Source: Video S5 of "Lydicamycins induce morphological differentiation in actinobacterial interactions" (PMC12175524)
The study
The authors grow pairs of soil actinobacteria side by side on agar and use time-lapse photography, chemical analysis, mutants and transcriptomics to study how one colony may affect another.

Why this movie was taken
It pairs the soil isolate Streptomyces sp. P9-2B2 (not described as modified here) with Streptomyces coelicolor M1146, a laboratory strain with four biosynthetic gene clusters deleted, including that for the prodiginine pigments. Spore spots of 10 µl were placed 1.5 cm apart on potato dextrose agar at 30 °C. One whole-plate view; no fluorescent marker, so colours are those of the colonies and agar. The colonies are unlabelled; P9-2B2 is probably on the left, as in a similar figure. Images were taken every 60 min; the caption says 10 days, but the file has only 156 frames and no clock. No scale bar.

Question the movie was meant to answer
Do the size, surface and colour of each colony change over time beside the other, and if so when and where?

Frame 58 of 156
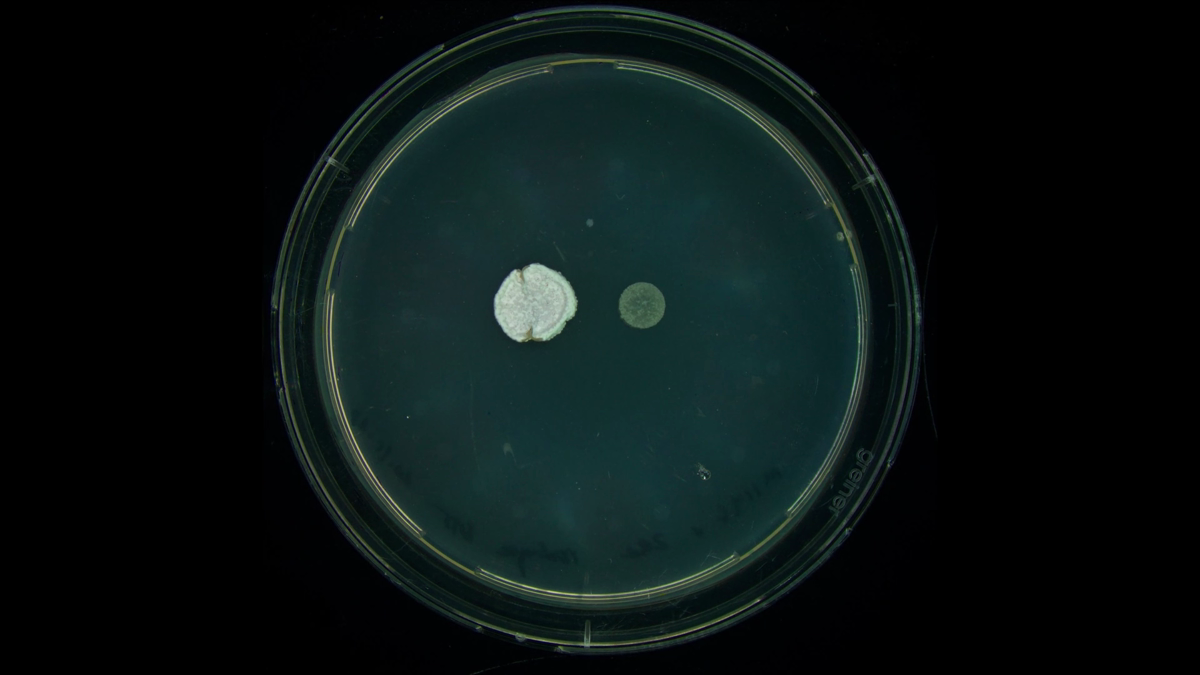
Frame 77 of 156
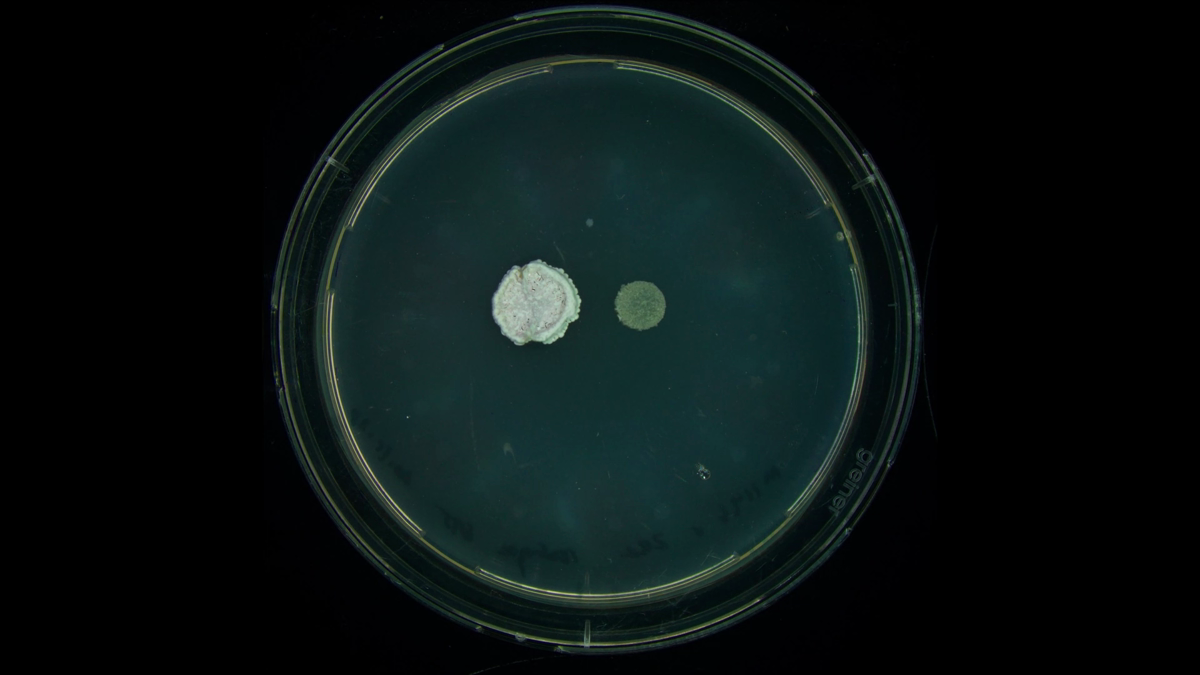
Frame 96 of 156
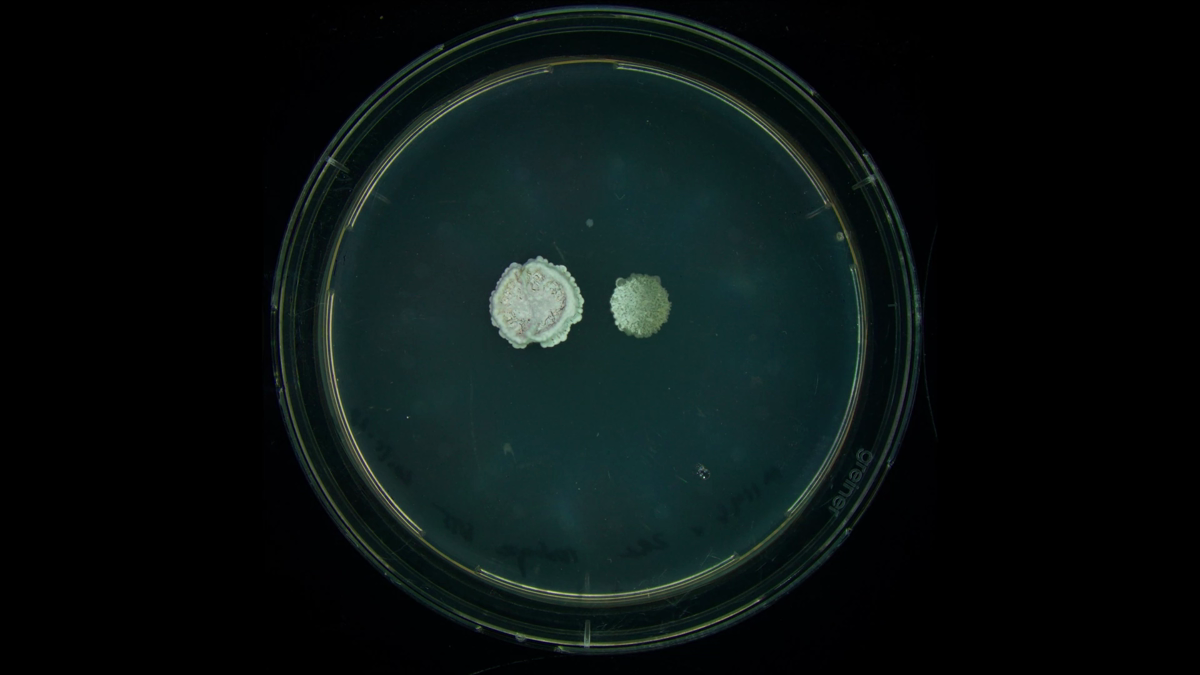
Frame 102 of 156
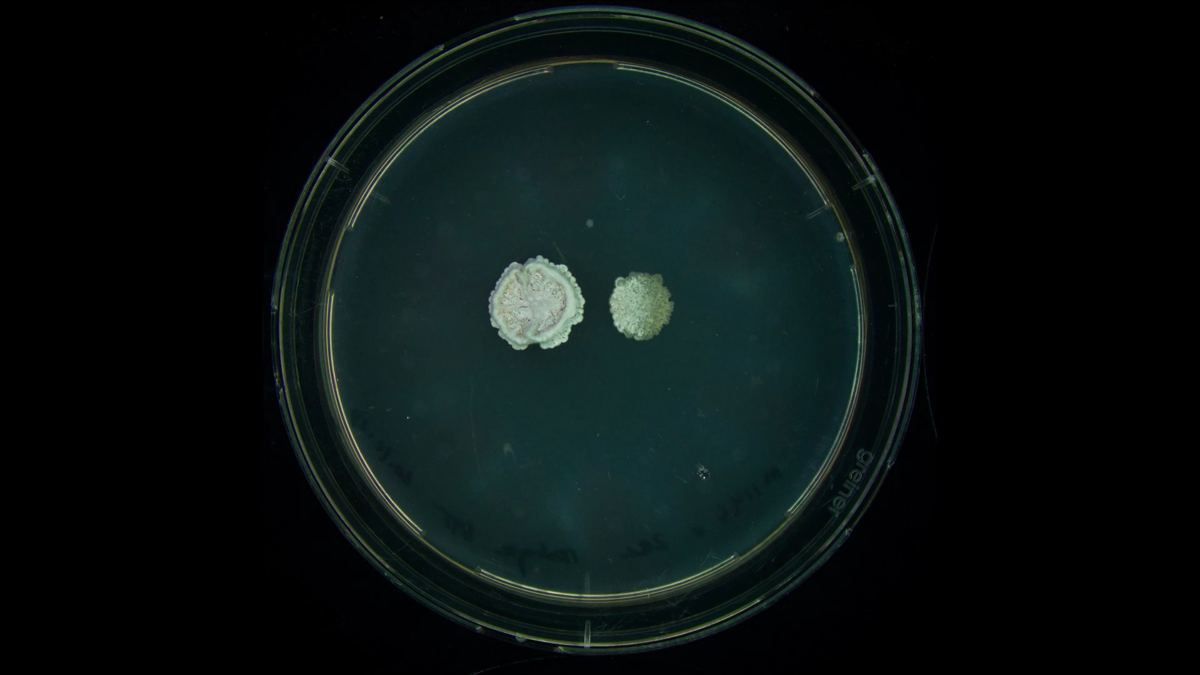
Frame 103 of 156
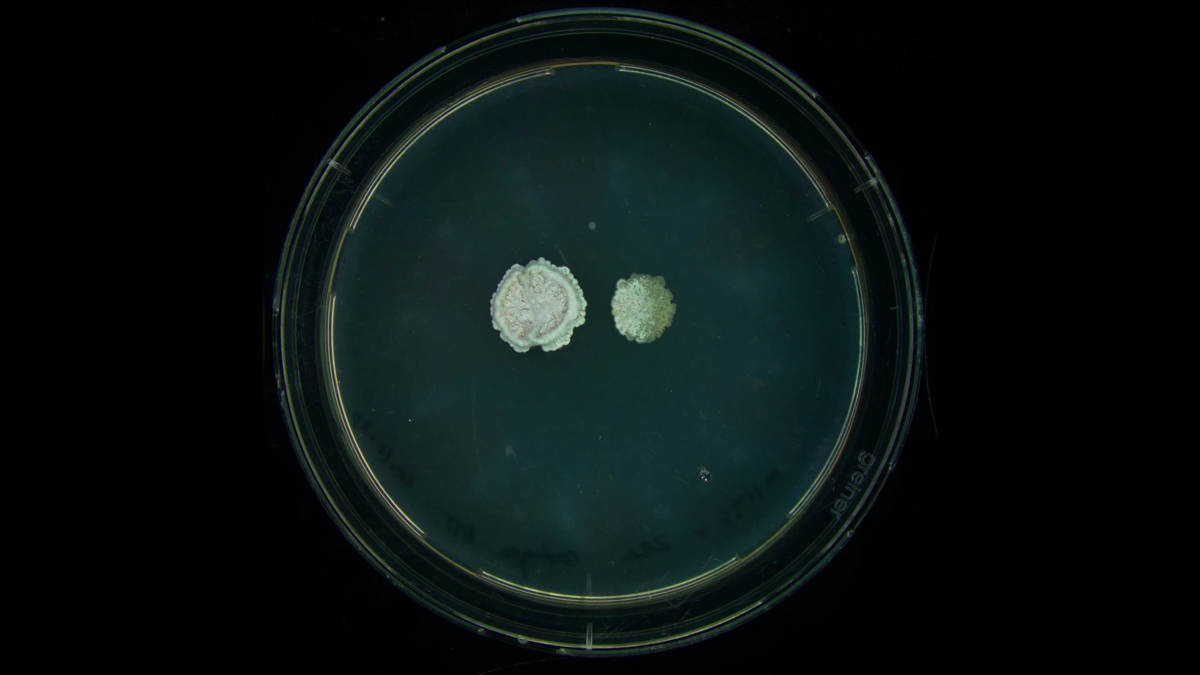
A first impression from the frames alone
M1146 first grows toward its neighbour, then reverses its bias and stops facing growth without contact. Between about frames 58 and 87 the facing edge advances fastest. The far edge then takes the lead, and by about 104-122 the facing edge is stationary roughly 3.4 mm short of P9-2B2 while the flanks and far edge keep growing. Simple inhibition or simple depletion would normally hold back the facing side from the start, so an early gain followed by arrest needs something more. Inferred options are a diffusible cue that stimulates at low dose and restrains at high dose, nutrients freed early and then exhausted, or early differentiation that removes growing tips. The lower flank keeps expanding after it whitens, which weakens the last option.

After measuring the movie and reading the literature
Colony grows toward its neighbour, then stops short
In one plate, a bacterial colony beside another species starts spreading earliest on the side facing that neighbour, but the same side then turns white and stops about 3 mm short of it while the flanks and far side keep spreading.

What could not be tested comes first: no movie shows M1146 alone, beside itself, or beside the lydicamycin-deficient strain, and this is one colony on one plate. The pattern is seen; its cause is inferred.

The pattern is real. After correction of a 2-pixel plate jump at frame 103, the presumed M1146 colony is almost still from about frame 20 to 60, then spreads first on the side facing P9-2B2. In frames 62-74 that edge moves about ten times faster than the far edge (2.12 against 0.22 px per 10 frames). By frames 87-101 the order has reversed, and after about frame 102 the facing edge is fixed with about 3.5 mm of agar in front of it, while flanks and far side go on. The kymograph shows it without segmentation.

Start and stop are graded by direction. Growth begins at frame 63 facing and 77 at the far side; arrest spreads from the facing point (101) to 120-128 and 140, reaching 7 of 18 sectors. This geometry suggests influences spreading from the neighbour. In 7 of 7 stopping sectors the margin whitens 13-24 frames before stopping, though part of that lag comes from where it was measured. The lower flank whitens so late that its continued growth does not argue against differentiation, as the first reader thought.

The other movies support only part. In Video S1 the facing edge stops while the far edge continues in 3 of 3 P9-2B1 colonies (frames 170-200: -1.5, -0.2 and 2.0 px against 5.0, 7.0 and 9.0), with a clear gap in 2 of 3. The early lean there exceeds drift in only 1 of 3. M145 does not show the pattern: its edge whitens yet advances until the gap closes. In S6, without lydicamycin, the facing side may also slow late (1.2 against 4.7 px, frames 110-150); the edge is poorly resolved, but if real this speaks against lydicamycin being required.

The paper reports near-side differentiation, lydicamycin's role in P9-2B1, and inhibition when given early. I found nothing on edge growth by side in text or Figs 1 and 5; Fig S10 could not be displayed. Arrest after induced differentiation is near what the paper explains; the early lean is not. Diffusible pH change on PDA is a serious rival with precedent, and promotion and inhibition between Streptomyces are both common. Verdict: a well-measured biphasic response in 1 of 1 M1146 colony, arrest half shared by P9-2B1, mechanism open; a new case of a known kind.

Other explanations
1. pH or nutrient change by P9-2B2, then local exhaustion (30%). For: a fungus on PDA promotes S. griseus before contact by diffusible alkaline products; possible facing slowdown in S6 without lydicamycin. Against: P9-2B2's own facing edge still enters the gap (584 to 588 px, frames 102-153; far edge 489 to 483), although slightly less than its far edge, so depletion is not excluded. Untested.
2. One compound stimulating at low and inhibiting at high dose (10-15%, overlaps the leading account). For: order of events. Against: no dose data on growth; S6 frames 50-70 give 4.5 facing, 3.2 far, 4.0-4.5 sides, the same small lean without lydicamycin, but that edge is hard to measure.
3. Chance asymmetry or M1146's own course (about 10%; n = 1, no monoculture). Against: graded order by angle, near mirror-symmetry of flanks, late arrest in 3 of 3 P9-2B1.
4. Imaging artefact (under 3%). Against: registration, two thresholds, edge visible before whitening, kymograph.

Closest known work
PMC12175524 (source, opened): nearest. Same movie and near-side differentiation; left as new: edge speed by side, early lean, graded arrest short of the neighbour.
PMC11420290 (opened in part): Pyricularia raises PDA pH and promotes Streptomyces griseus before contact; the promotion half only, different partner; no later arrest in the passages read.
PMC3201933 (opened in part): 64 soil Streptomyces on conditioned agar; growth or aerial-mycelium inhibition in 45% and growth promotion in 19%; both effects are common, but no side-to-side reversal in the passages read.
PMC13293705 (abstract only): motile Cupriavidus grows toward a neighbour and overgrows it.
PMC12911350 (abstract opening only): Vibrio swarms toward Bacillus pumilus, 'catch and kill'; motile cells.
PMC5821984 (abstract only): Streptomyces antibiotic stimulates Bacillus migration.
PMC10978900 (abstract only): zones between colonies not explained by depletion.

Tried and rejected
Plate jump at frame 103: real, corrected, does not create the effect. Threshold: no effect.
S1 gains were not drift-corrected after frame 80. One landmark patch moves toward the neighbour by about 3 px over frames 104-228, another by none; over frames 80-110 I estimate about 0.5 px, which could add about 1 px to a facing-minus-far difference. Differences are 3.6 px (top), 1.6 (middle) and 1.7 (bottom), so only the top is clearly beyond drift; my earlier '3 of 3' early bias is withdrawn. Drift toward the neighbour would hide, not create, the late arrest. In S1 the flanks equal or exceed the facing side by frames 110-140 in top and middle.
S1 bottom at frame 80 in a check (gap 5.2, gain -3.8) is a segmentation failure. False-colour frames 62-63 and a shift near 67 excluded. First S1/S4/S6 kymographs sampled wrong rows. S4: one flank matches or beats the facing edge (120-150: 9.5 against 9.0). S6 gap of about 76 px unreliable. Simple time-shift rejected because duration differs by side.

